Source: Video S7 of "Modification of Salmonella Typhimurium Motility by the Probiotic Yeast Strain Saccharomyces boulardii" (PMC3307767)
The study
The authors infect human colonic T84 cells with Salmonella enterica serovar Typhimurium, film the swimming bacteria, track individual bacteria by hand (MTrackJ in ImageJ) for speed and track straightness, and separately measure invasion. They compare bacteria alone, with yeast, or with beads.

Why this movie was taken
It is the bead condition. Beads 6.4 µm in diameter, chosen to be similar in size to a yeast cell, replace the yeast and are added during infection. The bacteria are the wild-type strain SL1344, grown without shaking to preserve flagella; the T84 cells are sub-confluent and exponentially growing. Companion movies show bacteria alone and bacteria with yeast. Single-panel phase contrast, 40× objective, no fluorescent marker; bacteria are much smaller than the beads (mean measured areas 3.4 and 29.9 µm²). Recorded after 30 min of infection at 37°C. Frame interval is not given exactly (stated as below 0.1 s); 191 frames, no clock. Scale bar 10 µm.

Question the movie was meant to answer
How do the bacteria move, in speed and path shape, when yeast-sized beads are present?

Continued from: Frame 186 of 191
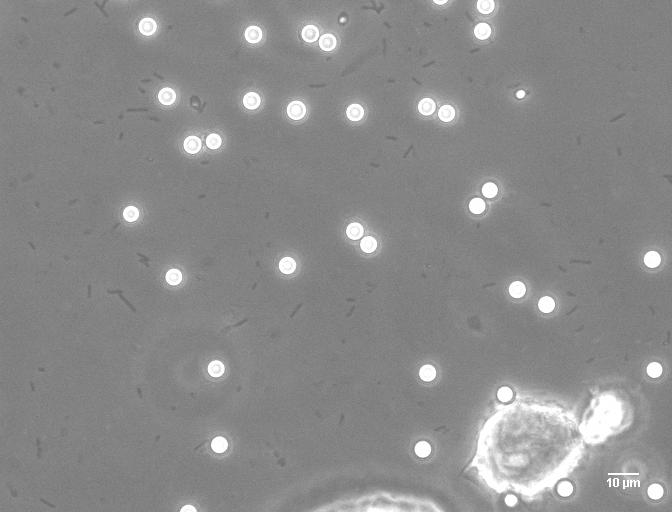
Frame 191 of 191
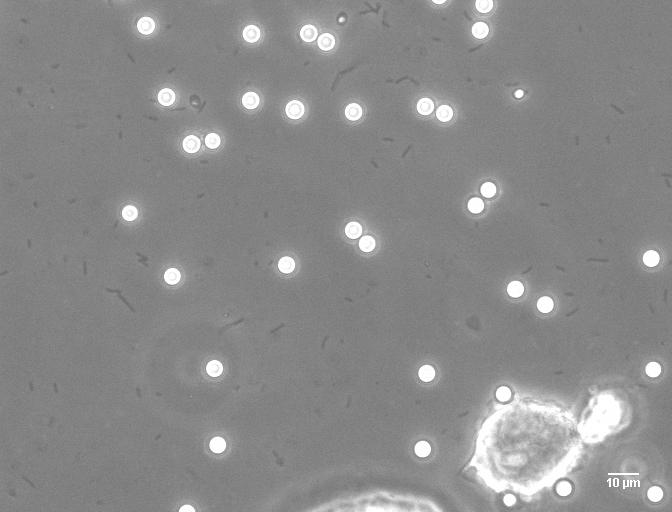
Swimming Salmonella finish the movie as they began, running among the beads rather than collecting on them. One rod skirts the left bead of the separated pair above the T84 cell, covering about 13 µm in five intervals (at least 25 µm/s). It passes within about 2 µm of the rim, yet neither its path nor the bead visibly deflects, again fitting an intact flagellar bundle and weak flow coupling.

Close by, a roughly 7 µm rod advances steadily but covers only about 6 µm (at least 11 µm/s) as its body rocks. It may be the slow long rod seen before, and no bead blocks it, so wobble or extra drag is the likelier limit.

The rod below the upper-right pair has pivoted without leaving, supporting attachment or immobility over pushing. The V-shaped pair, jointed rod and T84 outline are unchanged. Overall, the beads act mainly as passive obstacles; judging any effect on average speed or straightness requires the bacteria-alone tracks.

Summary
Salmonella's flagellar motors, powered by a proton gradient, spin a filament bundle that drives runs; loosening the bundle causes tumbles. Throughout this movie (under about 19 s, 30 min into infection), roughly half of the resolved rods swam among the beads while the rest did not travel. Independent headings by frame 10 (under 0.9 s) ruled out a shared current. Long, smooth arcs recurred, and one rod swam about 190 µm from frame 85 to 190 without a visible tumble, fitting an intact bundle. Bead encounters were brief, without accumulation, but several beads moved about 1-2 µm just as a swimmer met them (frames 63-66, 130-134, 148-151). One stationary rod spun about a fixed pole for the whole movie, so its motor was active although it went nowhere. The V-shaped pair stayed fixed; the jointed rod and the side-by-side rods pivoted in place. One long rod rocked slowly through the second half of the movie. The large T84 cell's outline never changed, so invasion was not seen.

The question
Largely answered for this movie. Across about 200 swimming tracks, speed has a median near 18 µm/s, with the middle half between 13 and 23 µm/s; these are minimum speeds because the interval is only known to be below 0.1 s. Paths are nearly straight to gently curved: net distance is typically about 97% of path length, with occasional sharp turns in open medium and between beads. Rods within 3 µm of a bead's rim keep roughly their own average speed, though such passages are few, and no swimmer is trapped. The beads therefore leave room for long, fast runs. Arcs are not caused by beads, since the companion bacteria-alone movie shows the same bias in turning direction and its paths are no straighter. Whether beads change absolute speed stays open, because neither movie's frame interval is known exactly.

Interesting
1. Swimmers push beads. Bead motion is larger when a swimmer is close, and in three cases the rod is seen at the rim as the bead starts to move away. In other work with another swimming bacterium, contact collisions cause such jumps (PMC11509676). I am fairly sure of these cases; other jumps, including most of those by the upper-right loose pair, have no resolved pusher. Compare bead motion with motile, paralysed-flagella and no bacteria.

2. One rod pivots about its pole roughly once every 12 frames, about 16 turns, always the same way. A flagellum stuck to the substrate is the likely tether, with a motor that rarely switches. That would match the long runs and the smooth swimming reported for invasion-primed Salmonella (PMC7806825). I am sure of the rotation, less of the tether. A faster camera and a switching mutant would test it.

3. Clearly curving long paths turn one way about three times as often as the other. Near-surface drag on a rotating body predicts such a bias, and Salmonella on glass follows right-handed curves (PMC3406100). I am fairly sure of the bias; tracking at known heights would test the cause.

4. The slow rocking swimmer noted from frame 70 onward is mainly one long cell, not a class: among tracked swimmers, longer rods are not slower. Strongly wobbling cells do tend to be slower, but wobble is harder to measure in slow cells. Fluorescent flagella would show whether its bundle is faulty.

